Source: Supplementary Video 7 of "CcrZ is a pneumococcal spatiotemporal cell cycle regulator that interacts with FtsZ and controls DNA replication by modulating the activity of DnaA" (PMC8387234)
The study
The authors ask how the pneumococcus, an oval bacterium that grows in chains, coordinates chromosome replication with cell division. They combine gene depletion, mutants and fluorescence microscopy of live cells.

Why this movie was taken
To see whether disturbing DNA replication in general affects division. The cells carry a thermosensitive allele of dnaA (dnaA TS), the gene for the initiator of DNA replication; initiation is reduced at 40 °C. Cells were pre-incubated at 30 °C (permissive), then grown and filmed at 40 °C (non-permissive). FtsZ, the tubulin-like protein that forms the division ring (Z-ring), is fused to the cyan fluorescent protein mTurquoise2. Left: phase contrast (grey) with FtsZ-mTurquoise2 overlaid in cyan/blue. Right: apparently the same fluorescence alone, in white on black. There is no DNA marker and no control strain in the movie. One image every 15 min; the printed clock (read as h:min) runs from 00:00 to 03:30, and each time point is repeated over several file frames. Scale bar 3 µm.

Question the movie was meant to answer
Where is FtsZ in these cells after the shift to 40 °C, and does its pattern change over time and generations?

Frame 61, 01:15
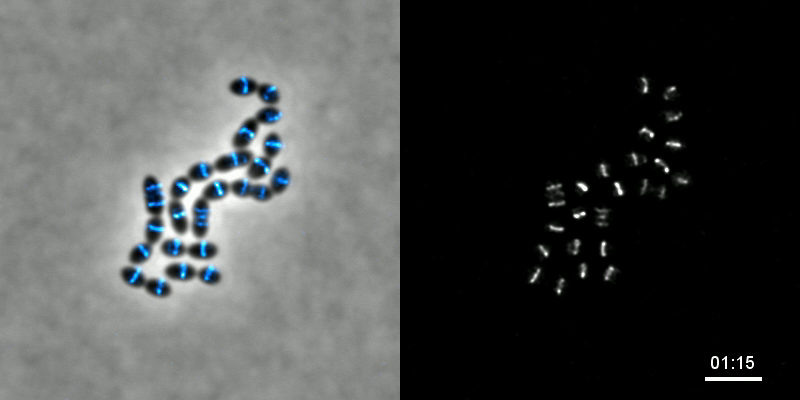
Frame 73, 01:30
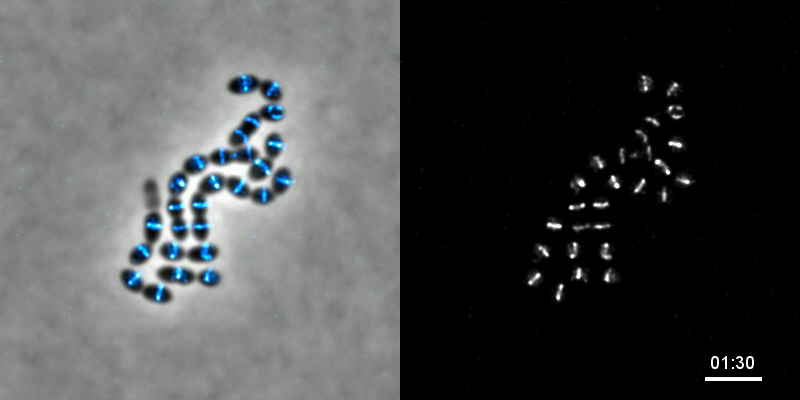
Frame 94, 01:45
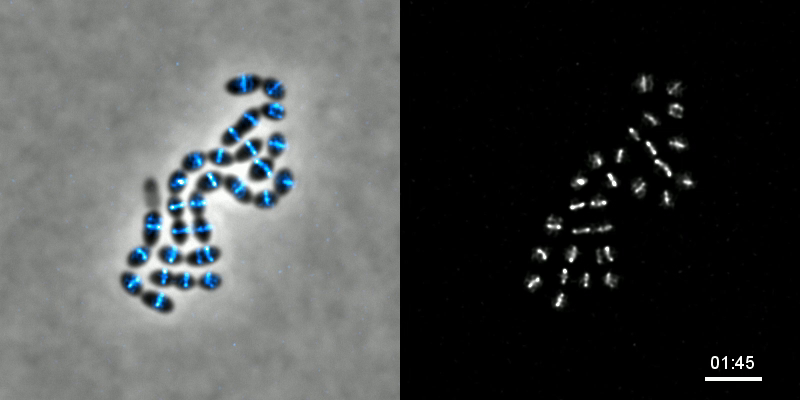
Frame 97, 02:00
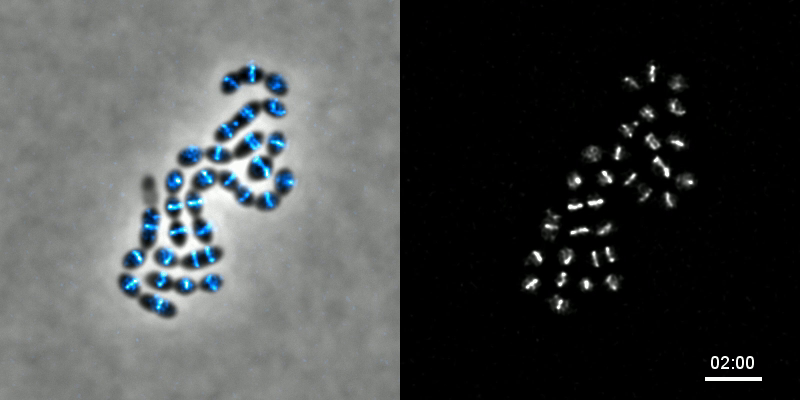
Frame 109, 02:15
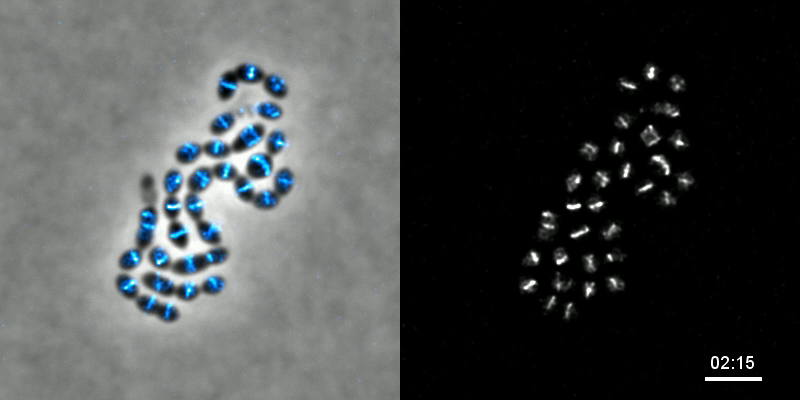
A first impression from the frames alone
Lysis mostly strikes cells with organized FtsZ bands, while cells with diffuse FtsZ tend to survive. Seen: in the frame before loss, the first victim had three bands, the second had FtsZ in both halves plus a septal spot, the fourth and sixth had paired bands and the fifth had an off-axis band. Only the third was patchy. Meanwhile the swollen mesh-filled cell and most ordinary-sized diffuse cells stay intact to 03:30, when about half of the living cells are diffuse. Inference: lysis may require active, FtsZ-directed wall synthesis and cleavage, so losing the ring could go with an arrested, protected state instead of leading to death. Six deaths are too few to be sure, and bands were also the commoner pattern early on.

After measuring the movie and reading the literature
FtsZ order does not pick out bursting cells
In one microcolony of pneumococci with reduced DNA replication, the six cells or half-cells that burst had no more orderly FtsZ than cells alive at the same moment, so there is no support for the idea that losing the division ring protects from bursting, although six deaths are too few to rule it out.

First the limits: this is one microcolony with six deaths, no DNA marker, no lytA mutant and no second dnaA-TS movie, so no cause can be tested here.

The cells carry a heat-sensitive DnaA and fluorescent FtsZ. Over 3.5 h at 40 °C, rings give way to patchy or diffuse FtsZ and six cells or half-cells lyse. The first reader saw organised bands in five of the six just before loss and suggested that ring loss protects.

The losses are real and the descriptions broadly right. What was missing was the comparison group. I outlined all cells, scored how concentrated FtsZ was, and ranked each victim among cells alive at the same time. The six victims fall in the middle: mean rank 0.52 against 0.52 by chance (p=0.48). Outlines without manual merging give 0.37, again no excess. The score is not blind: its median falls from 0.78 to 0.58 as FtsZ delocalises.

Exposure explains the impression. Only 27 of 260 cell-intervals were clearly diffuse, mostly late. Equal risk predicts 0.73 deaths among them; none occurred. The hazard ratio for diffuse cells runs from 0 to 2.72, so protection is unsupported rather than refuted. Two measures lean the reader's way: axial contrast (p=0.13), and band number, with 3 deaths in 30 multi-band intervals against 3 in 236 (p=0.018). Multi-band cells tend to be long, so the two are entangled.

Victims were also larger than most cells at risk: mean area rank 0.85 (p=0.0013), 5 of 6 deaths in the largest quarter. This is fragile. It becomes p=0.03 without manual merging and p=0.20 if only the half-cell victims are shrunk, and most of the very largest objects survived.

Related evidence is mixed. Published FtsZ depletion gives enlarged spheres and LytA-dependent autolysis, while EzrA depletion distorts cells without visible lysis. In the paper's depletion movie, cells swell and debris builds up, which I did not count. An arrested, anucleate state could produce both diffuse FtsZ and survival; dnaA-TS cells are often anucleate and order correlates weakly with growth. That is inference.

The paper shows FtsZ mislocalisation, aberrant septa and anucleate cells; the passages and Figs 3, 4, 5 and Extended Data Fig. 4 contain no lysis analysis.

Conclusion: the stated contrast is best read as base rate and timing. A fair test needs many microcolonies with a DNA marker, matched for time, area and growth.

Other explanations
1. Losing FtsZ order protects (reader). For: 0 deaths in 27 strictly diffuse intervals. Against: 0.73 expected; hazard ratio per SD of order 1.05-1.11; published FtsZ depletion ends in LytA-dependent autolysis, though depletion is not delocalisation. The decisive test (FtsZ or septal synthesis blocked, lytA deleted, many colonies) cannot be run here. About 12%.
2. Arrested, perhaps anucleate, cells lose order and also do not lyse. For: 219 links; in late intervals order and growth correlate weakly (Spearman 0.25, p=0.002, cells repeated); dnaA-TS has anucleate cells. Against: no DNA marker; links exclude cells that divided or died. About 35% as a contributor.
3. Several or misplaced bands raise risk. For: 3 deaths in 30 intervals versus 3 in 236. Against: confounded with length and normal late division; counter chosen after the fact. About 30% as a contributor.
4. Large size raises risk. For: p=0.0013, p=0.013 conditional on order. Against: p=0.20 when two half-cell victims are shrunk; most of the largest objects survive.
5. Outlining artefact: merges were made knowing the victims; without them order stays null and size weakens to p=0.03.

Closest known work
Nearest: PMC8687745 (opened). Pneumococcal FtsZ depletion gives enlarged spheres, LytA-dependent autolysis and loss of viability; wall synthesis continues diffusely. Same organism and loss of FtsZ order; differs because FtsZ is removed, not delocalised. It also reports EzrA depletion as bacteriostatic without visible lysis, which leaves room for ring disorder without lysis.
PMC5448163 (opened): dnaA CRISPRi gives anucleate cells and heterogeneous size; ftsZ repression gives ballooning cells. No lysis-versus-FtsZ scoring in the passages read.
PMC9216600 (opened): pneumococci without septal capsule bind more LytA and lyse more readily (lysis tested on boiled cells).
PMC10333910 (not opened, abstract): lysis probability rises with filamentation under beta-lactams.
Left as new: only an unreplicated hint, from six deaths, that larger or multi-band dnaA-TS cells lyse more often.

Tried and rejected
Order: bright-pixel share and CV (p=0.48, 0.44), axial contrast (p=0.13) and band number (p=0.018). Above-median-size cells only: rank 0.60 versus 0.54, p=0.30. Dropping each time point: never significant. Conditional regression with area: order p=0.91. Total FtsZ was higher in victims (0.75, p=0.025) but follows area; mean intensity was not (p=0.58). Pre-lysis growth, 4 of 6 victims linkable: +0.21, +0.08, +0.15, +0.02 against others' medians 0.02, -0.01, -0.01, 0.05, so one of four grew less. At the 0.55 cut, 18 of 27 linked diffuse cells were still diffuse next step. My earlier wording that victims were "mostly the biggest cells" is withdrawn: the largest object died at 1 of 5 death-preceding time points.

